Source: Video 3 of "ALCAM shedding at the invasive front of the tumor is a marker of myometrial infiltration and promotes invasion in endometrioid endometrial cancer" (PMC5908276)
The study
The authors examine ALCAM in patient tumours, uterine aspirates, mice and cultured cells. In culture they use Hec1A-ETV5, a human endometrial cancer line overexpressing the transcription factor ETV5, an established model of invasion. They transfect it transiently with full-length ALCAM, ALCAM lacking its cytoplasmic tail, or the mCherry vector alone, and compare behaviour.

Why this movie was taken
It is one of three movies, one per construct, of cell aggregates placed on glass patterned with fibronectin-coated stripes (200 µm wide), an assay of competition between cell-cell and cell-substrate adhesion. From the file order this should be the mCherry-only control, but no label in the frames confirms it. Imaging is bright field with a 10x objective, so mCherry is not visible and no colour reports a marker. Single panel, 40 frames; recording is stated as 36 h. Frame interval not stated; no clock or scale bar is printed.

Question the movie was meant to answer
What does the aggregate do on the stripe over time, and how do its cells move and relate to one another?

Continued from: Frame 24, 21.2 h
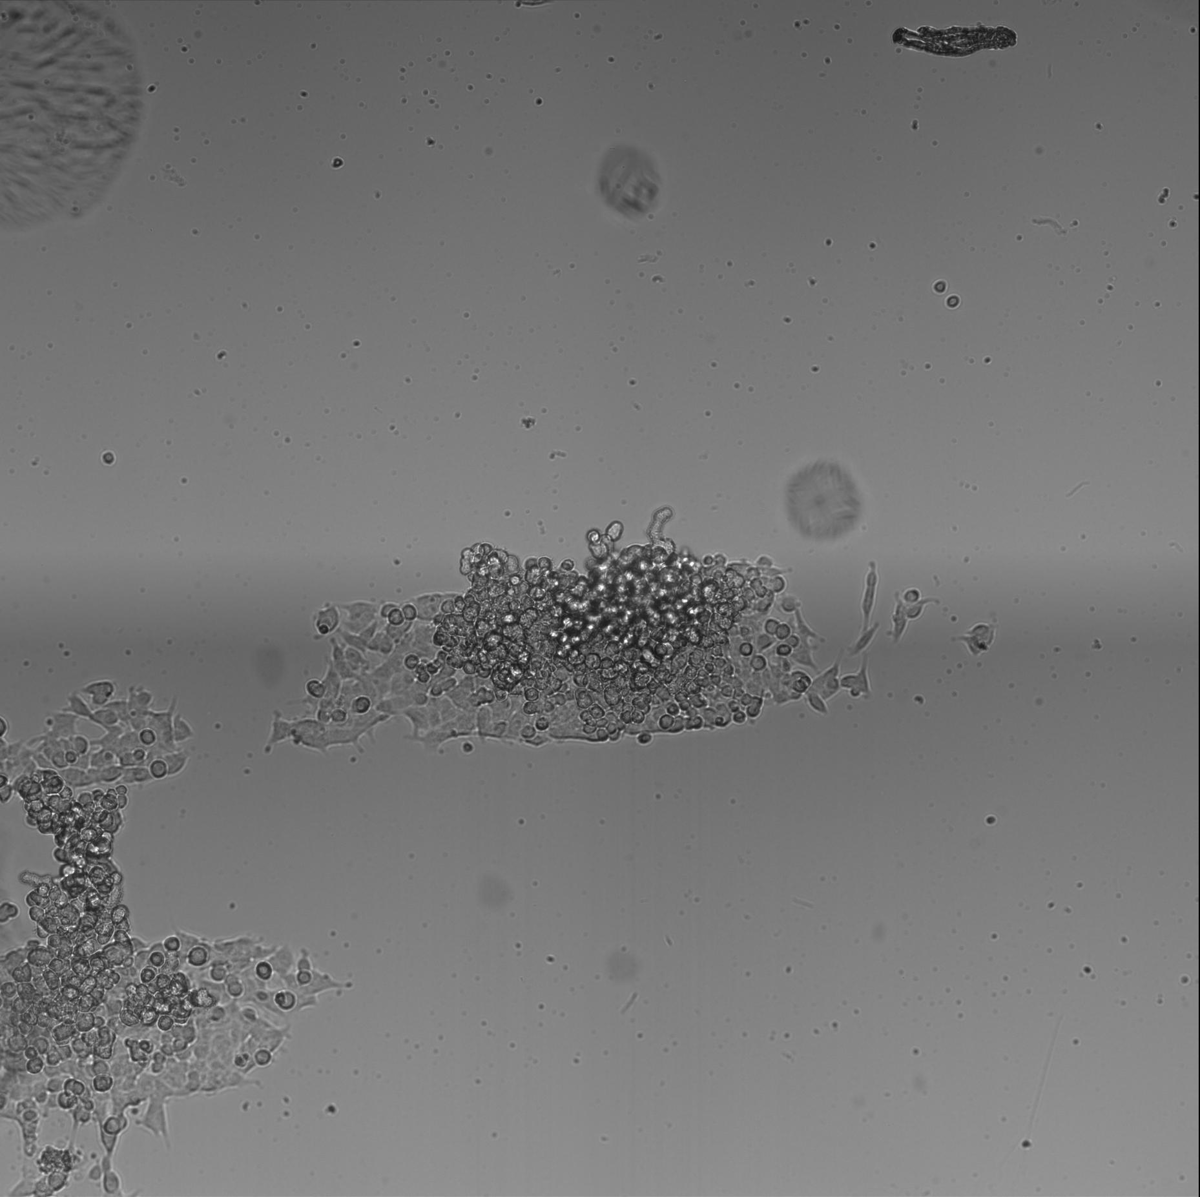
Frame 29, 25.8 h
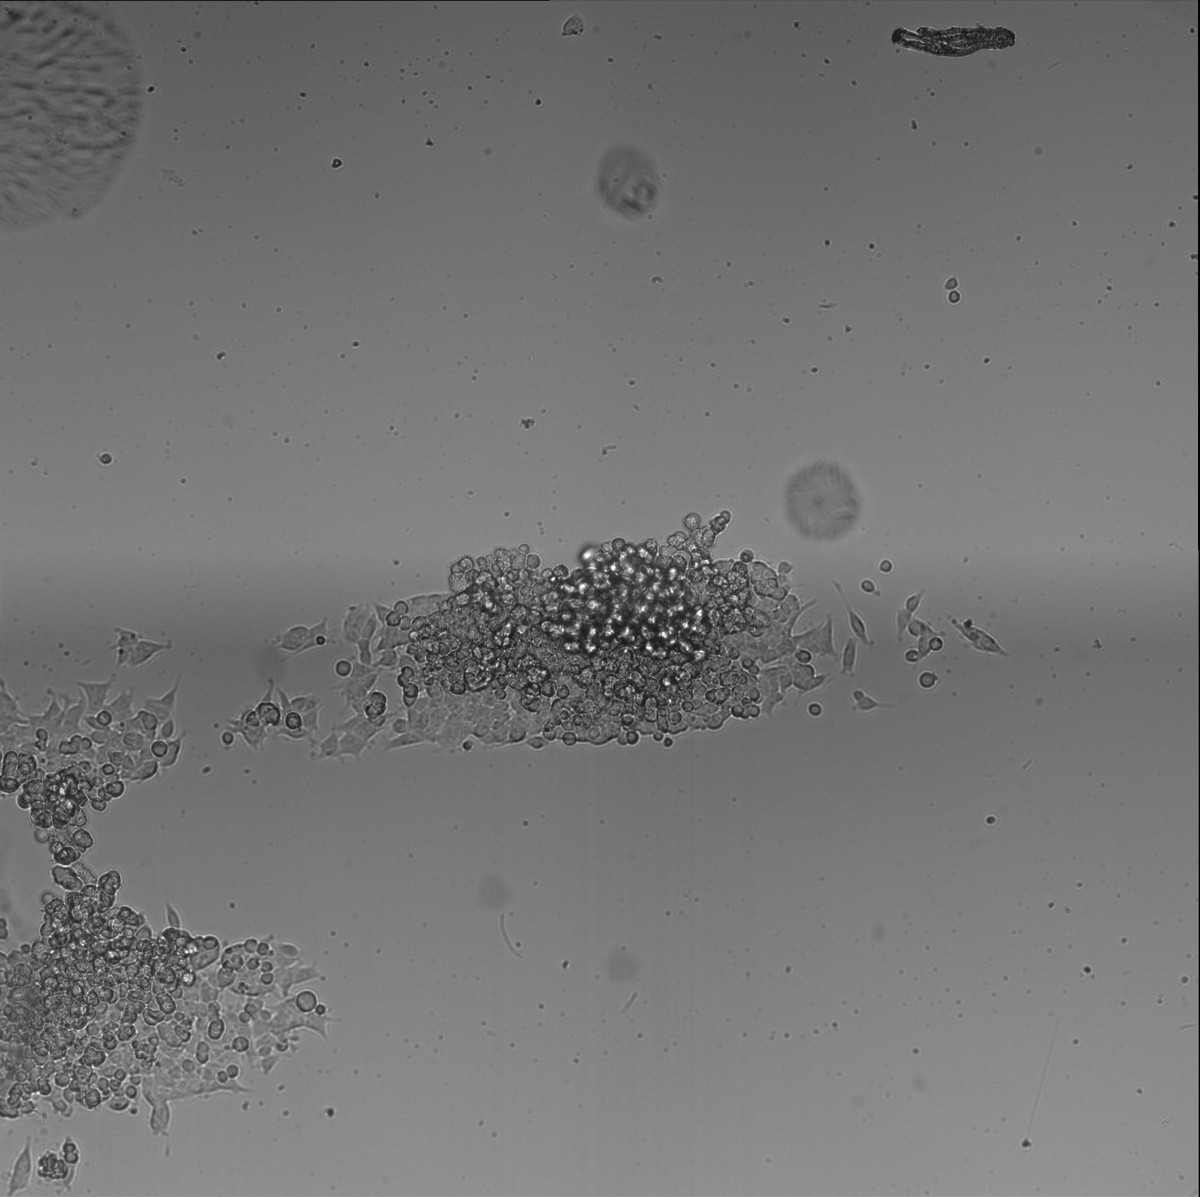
Cell-cell cohesion now fails at the sheet's end facing the neighbour, where earlier the cells moved out still touching. The leading cells there stretch forward, drawn to a narrow link by 23.1 h, and a small group stands free by 24.0 h. The group then partly rounds into a clump at 24.9 h and respreads beside followers by 25.8 h. Traction probably outpulled the junctions, although the freed cells still cling together. Cells at the opposite end also scatter further, while the lower margin holds and the core stays piled up.

The freed patch of the neighbour also releases a spindle-shaped cell by 24.9 h, which crawls into the gap between the two aggregates. Migration from both sides strengthens the idea of a shared stripe. The bridge does not last: it thins from about 24 h to a tenuous chain of a few cells, as rounded cells gather at both anchors, probably through contractile pull. The strands below the fan thin, round up and part by about 23–24 h, leaving a lone spindle cell and a granular clump outside; the fan's lower edge then straightens, with one pointed cell still projecting. The fan's front moves forward until 24 h but pulls back, for no net gain.

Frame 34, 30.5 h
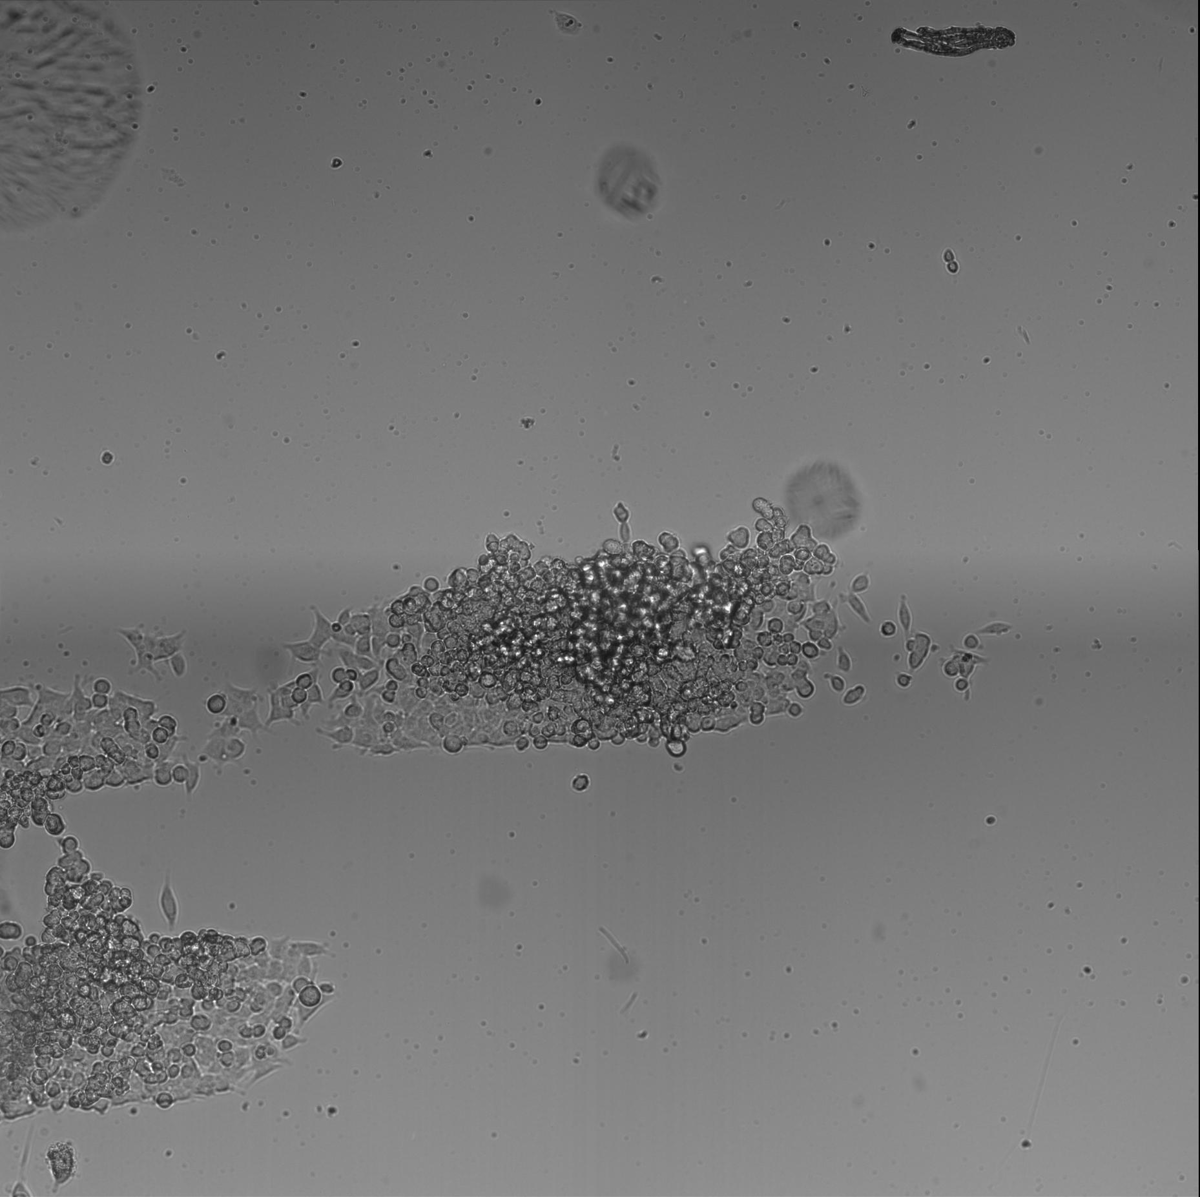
The two sheets are closing the gap between them cell by cell, with adhesions made and broken along the way. The group freed from the central sheet stretches to a thin link at 27.7 h and then splits in two. Part rounds up near the sheet, while flat cells stay out ahead, and by 30.5 h a loose chain nearly reaches the neighbour's patch. That patch also sends cells out, one settling beside the earlier lone migrant. Contact across the gap is not certain, but the route supports a shared stripe.

The fan's lower edge now runs straight and roughly parallel to the lower edge of the patch, and a protrusion past it withdraws by 28.6 h. The two edges lie about as far apart as neighbouring stripes do in the companion movies, which strengthens the case for a second stripe. The fan's upper edge slopes inward toward its front, so only part of the stripe's width is filled there. By 27.7 h a spindle cell leaves that upper edge and stays elongated across the stripe's axis. In one companion movie, spindle cells form similar files across the gaps, so the intervening glass is probably poorly adhesive with occasional footholds. There, the bridge shrinks to a point contact or breaks.

The central core stays multilayered, and scattered cells at its far end gain no net ground.

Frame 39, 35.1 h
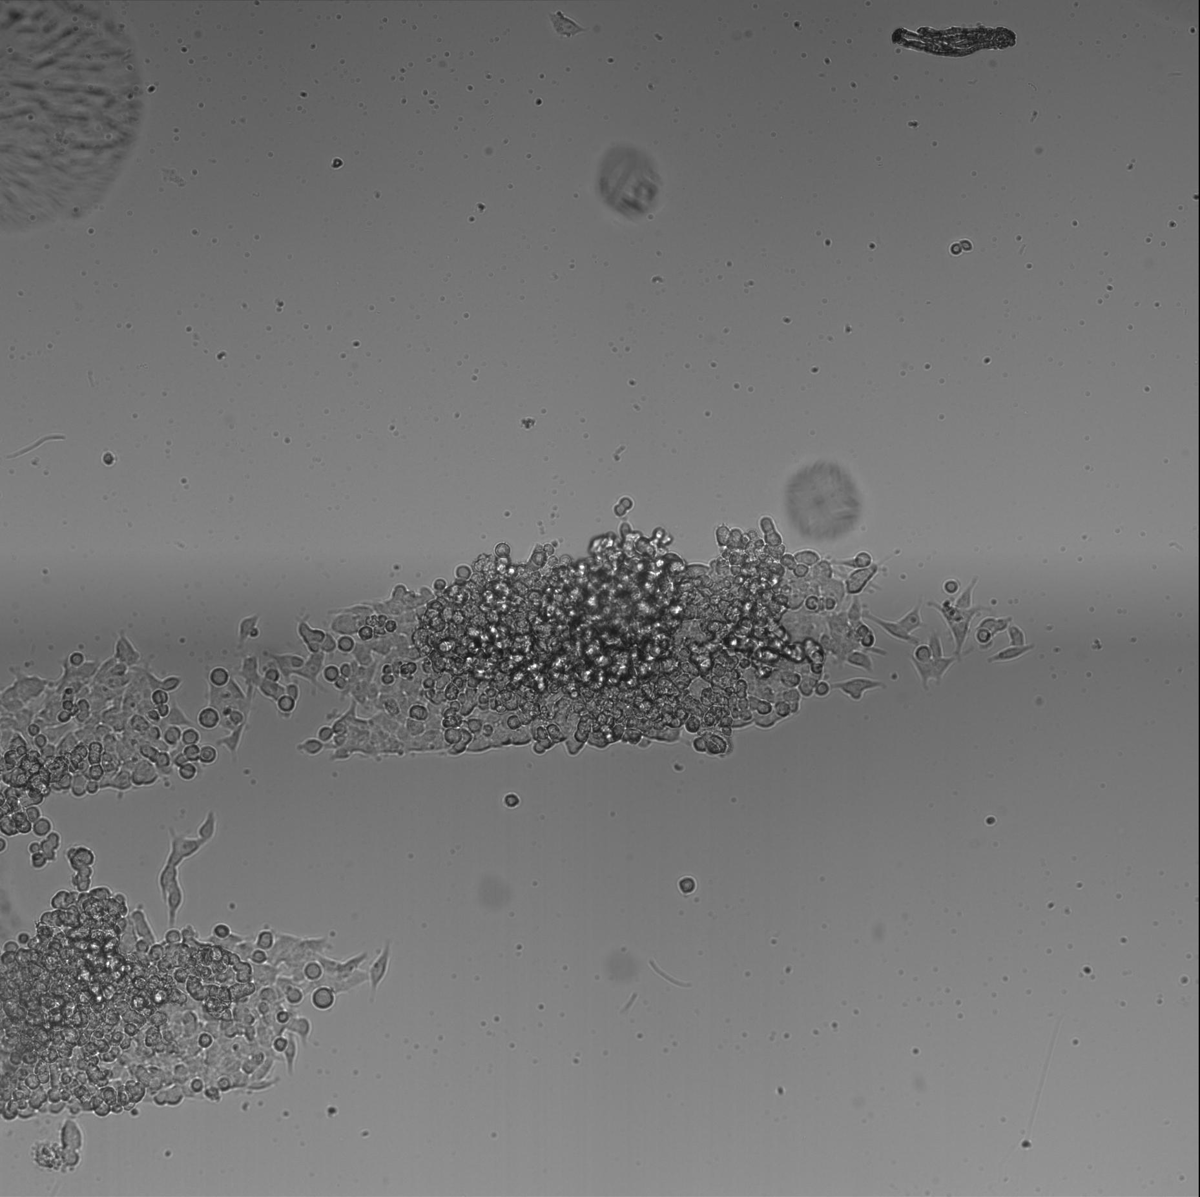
The two sheets now share migrating cells along the probable common stripe, but their junctions do not fuse into a continuous sheet. The chain between them opens midway at 31.4 h, as cells on the central side rejoin their sheet, looks nearly continuous at 32.3 h, then loosens again into angular and rounded cells with narrow gaps. The patch reabsorbs its wandering migrants by about 33 h, so separation here is reversible.

Over the poorly adhesive glass, the neighbour's bridging cells change sides. They stand on the pile at 31.4 h, barely in touch with the patch; at 32.3 h they hang from the patch as a string whose tip just reaches or just misses the pile. By 33.2 h the string has broken, leaving a small clump between, and the pile has settled into a compact mound, consistent with released tension or plain cohesive rounding. Nearby, the lone spindle cell becomes a strand of about three flat cells. A rounded cell from the pile touches it at 32.3 h, just before it thickens, so recruitment probably contributes. This strengthens the case for some off-stripe adhesion.

Pointed cells advance from the fan's upper corner. Beyond the central sheet's far end, scattered cells spread further and gain slight ground. The central core remains multilayered and its lower margin fixed: traction has extended the aggregate without overcoming its cohesion.

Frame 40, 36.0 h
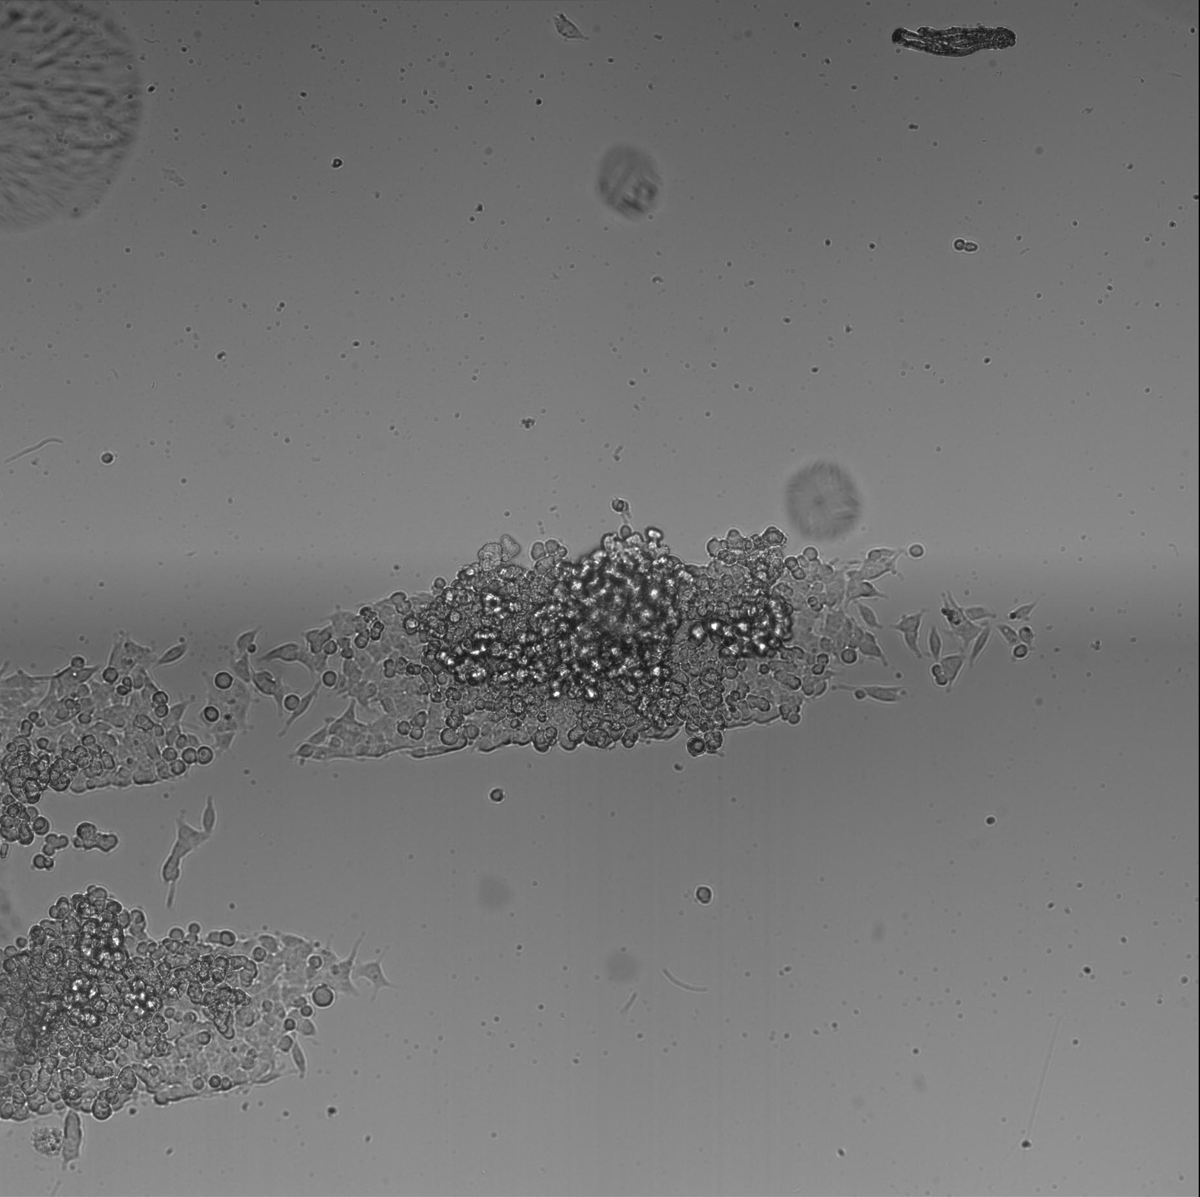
Over this last interval the balance between traction and cohesion barely shifts, but contacts keep turning over. The rounded clump left by the broken bridge, which touched the neighbour's pile at 35.1 h, now lies free of it beside the cells hanging from the patch. Cells over poorly adhesive glass therefore probably go wherever junctional pull is stronger. The off-stripe strand also loses contact with the fan, yet its cells stay attached to one another. At the fan's front, a spindle-shaped lead cell spreads into a multipolar one without clear advance.

Edge cells lie flat along the lower margins of the fan and central sheet, and the latter's corner tapers forward along that line, as expected at a fibronectin border. Cells in the gap remain a loose, changing chain, and those beyond the far end rearrange with little net gain. The core is still multilayered, though a ridge of piled cells on its far side has drawn inward, so 36 h of spreading has not dissolved it. Whether ALCAM sets this balance requires the other two movies.

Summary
Hec1A-ETV5 cells hold together through cadherins and ALCAM while integrins, pulling on fibronectin, draw them outward. At 0 h cell-cell contact dominates, and the central aggregate is a rounded, multilayered clump. By 2.8 h flat cells fringe its base. The lower flank nearly stops at about 4.6 h, forming a straight margin that probably marks the fibronectin border, and later spreading runs mainly lengthwise. By 36 h the aggregate is roughly three times its starting length but only about one and a half times as wide, and its core is still piled up.

Cohesion gives way mostly at the ends. Loose cells stand off the far end from early on. A group breaks free toward the neighbour at 24.0 h, and from 30.5 h a changing chain of cells occupies the gap without fusing the two sheets. The neighbour probably spans two stripes: its patch and fan have lower edges about one stripe spacing apart. Its bridge over poorly adhesive glass thins, breaks and rejoins repeatedly, last snapping by 33.2 h.

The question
The aggregate becomes a sheet guided along the probable stripe (7.4–36.0 h). Flat cells mostly stay in contact within it, angular or spindle-shaped cells lead or detach at its ends, and the core stays multilayered. Detached cells often rejoin others, so separation is partial and reversible rather than complete dispersal (30.5–36.0 h).

The movie answers clearly what the aggregate does, but only partly how its cells move: bright field cannot follow individuals through the pile, show junctions or reveal the fibronectin. It cannot show ALCAM's role alone, because no label confirms the construct. In the companion movies one set of aggregates spreads thinner and fills several stripes, while the other stays compact and spreads little over 36 h. Aggregate sizes and numbers differ between them, so replicates are needed before crediting ALCAM.

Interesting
First, the neighbour's bridge repeatedly parts and reforms, its cells pass from pile to patch, and its pile rounds up after breaking. In other work, keratinocyte sheets form suspended, contractile bridges over matrix-free gaps (PMC4309897), so bridging cells here may carry tension. The breaking is clear, the tension likely. Laser cutting the bridge and measuring recoil, with and without a myosin inhibitor, would test it.

Second, some cells adhere outside the stripes, and they line up across the stripes' axis. Strands grow below the fan from about 11 h to 23 h, near faint lines present at the start, and a spindle cell leaves the fan's upper edge by 27.7 h to become a strand of about three. A companion movie shows similar files across its gaps. Narrow residues of protein left by patterning may guide them, or cells may deposit their own matrix; no line is visible under the upper strand. The strands are clear, the cause a guess. Fluorescent fibronectin would test it.

Third, the core persists although the sheet's footprint grows three- to fourfold. Division may replenish it, or flattening cells may simply cover more area. In other aggregates on fibronectin, cells pass from the pile into a spreading monolayer (PMC5691206). I am unsure which applies. A nuclear reporter with confocal imaging, plus a proliferation inhibitor, would separate these.

